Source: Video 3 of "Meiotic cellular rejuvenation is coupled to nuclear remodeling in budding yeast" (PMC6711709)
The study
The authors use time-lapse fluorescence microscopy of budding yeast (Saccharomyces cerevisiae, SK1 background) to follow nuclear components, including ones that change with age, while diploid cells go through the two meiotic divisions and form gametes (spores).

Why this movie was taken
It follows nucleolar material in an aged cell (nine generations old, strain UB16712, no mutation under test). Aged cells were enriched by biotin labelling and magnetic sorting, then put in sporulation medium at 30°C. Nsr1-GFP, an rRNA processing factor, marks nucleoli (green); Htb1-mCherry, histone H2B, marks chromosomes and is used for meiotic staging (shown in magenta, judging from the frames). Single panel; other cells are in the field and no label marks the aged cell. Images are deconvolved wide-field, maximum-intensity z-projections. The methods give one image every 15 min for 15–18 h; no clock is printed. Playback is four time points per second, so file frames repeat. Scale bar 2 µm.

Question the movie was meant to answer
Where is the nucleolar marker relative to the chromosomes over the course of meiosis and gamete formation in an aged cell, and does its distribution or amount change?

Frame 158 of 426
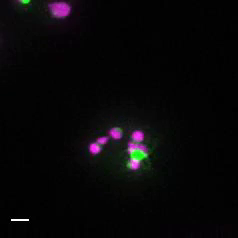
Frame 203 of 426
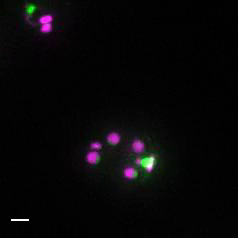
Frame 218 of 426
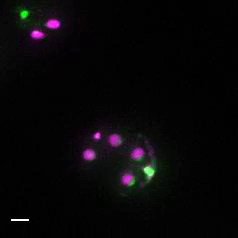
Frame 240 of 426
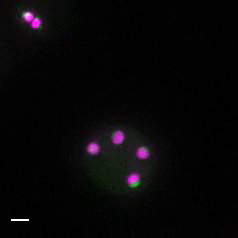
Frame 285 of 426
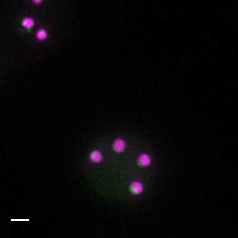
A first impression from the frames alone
Histone leaves the remnant and spreads as a marginal arc one step before the Nsr1 body is lost. At frame 218 about half the histone has left the body and a patchy arc over 5 µm long lines the cell margin, while the Nsr1 core stays compact. One step later everything outside the gametes is gone. Two-stage destruction would fit this: the envelope leaks first and releases histone, while condensed nucleolar material holds together until proteolysis. Mechanical stretching of an intact remnant is a strong alternative.

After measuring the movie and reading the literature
Discarded histone spreads out before nucleolar material disappears
In one aged yeast cell making spores, roughly a third of the histone in the discarded nuclear remnant spread along the cell edge in the last 15-minute image before the remnant vanished; in one other aged cell, without any such spreading, discarded histone faded before the ribosomal-DNA label.

The deciding test, a membrane and vacuole marker imaged with histone every minute, does not exist in these movies. What follows is one cell at one time point, plus one other cell with a related but different behaviour.

During spore formation part of the old nucleus stays outside the gametes and is destroyed. In aged cells it holds nucleolar protein and some histone. At frames 218-224 of Video 3, a single exposure, a patchy band appears along the cell edge. The remnant's histone falls by 28-46% depending on baseline and method; Nsr1 falls by about 20%, but it is clipped, so the two losses cannot be ranked. The band gains about 44% of the missing histone, and total red changes by only 3%, so histone moved. Its upper part is mainly histone, its lower part carries both labels, and the whole-band sum gives green an equal share of its body loss. One step later both remnants are gone and the interior fills with haze absent at 222. The observation is confirmed, with 'half' softened and 'Nsr1 stays' only partly shown.

The meaning cannot be settled. In Video 4 the discarded pore compartment forms a similar arc and keeps it for about 22 time points, so an arc can be a stretched compartment. A second histone fragment in the Video 3 cell does not leak. I favour chromatin spreading inside a drawn-out compartment (about 0.5) over a leak (about 0.3). Against my reading, this arc appears only in the last step, and Video 2 shows none.

Video 2 shows a histone-first order in 1 of 1 cell. H2A-mApple falls 5,011, 3,392, 1,527, 32 at frames 222, 229, 237, 244, while TetR-GFP goes 10,275, 7,961, 5,044, 6,028, then 3,860 and 1,512 at 252 and 259, and is near background at 267: about 45 min later. Both labels fall together at first, background green is already rising (41 to 48 to 57), there is no reliable earlier baseline, and the labels may differ in stability. In Video 13 an aggregate is lost in the same step as the vacuole rim, with no staging, though it has no histone marker.

The paper shows discarded histone; Fig 2B skips the arc frame and Fig 1C shows rDNA signal without visible histone at 375 min, undiscussed in the passages read. Searches found nothing on order, but the Eastwood papers, Fig 4, Fig 5 and the imaging table were not read before the call limit.

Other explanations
1. Envelope leaks first, freeing histone; nucleolus holds until proteolysis (about 0.3). For: occurs just before loss; upper arc histone-selective; Video 2 histone falls before TetR-GFP. Against: lower arc and whole-annulus sum contain both labels; second fragment does not leak; the band is patchy, whereas free histone should be diffuse; no arc in Video 2.

2. Vacuolar lysis already under way in that exposure, pushing a broken remnant outward (about 0.15). For: timing; the paper says under 25% of vacuoles crumple for over an hour. Against: interior signal at pre-loss level at 222.

3. Codec, drift or projection artefact (about 0.05). Against: arc absent by the same measure at the other six time points measured, and gamete nuclei stay steady. For: blocky chroma errors do surround bright objects.

4. For Video 2 only: label properties (mApple against GFP in acid or protease; general knowledge) rather than real order. Not excluded.

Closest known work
PMC6711709 (opened, the source; the only paper opened): same cell, chromatin discarded with the nucleolus and later lost. Left as new: the marginal histone arc one step before loss (1 cell) and histone fading before TetR-GFP (1 cell; the end state is visible in its Fig 1C but not discussed in the passages read).
PMC9754704 and PMC7529410: not opened, abstract openings only; meiotic pore remodelling and pore sequestration, no histone order stated there.
Eastwood et al. 2012 and Eastwood and Meneghini 2015: cited by the source for vacuolar destruction of uninherited material; not found by search and not read, so they could already describe staging.

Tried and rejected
Bleaching or focus loss (gametes steady). Pure codec bleed (sector test). Equal spread of both labels: supported by the whole-annulus sum, not by the upper sector; left as mixed. Automatic remnant finding in Video 2 locked onto gamete nuclei in several frames. Hand-placed positions work for 222-259; those for 199, 207 and 214 landed on the masked edge, and 267 has red spill from a gamete, so Video 2 has no reliable baseline before 222. Video 13: Hsp104 peak falls 189 to 117 with loss of the vacuole rim at the same step (177 to 184), no staging, no histone marker. Video 12: pore signal fades around 184-199, no histone marker. Video 1's red at the aggregate and Video 4's red in the arc are compression patterns. The neighbour cell in Video 3 was uninformative.

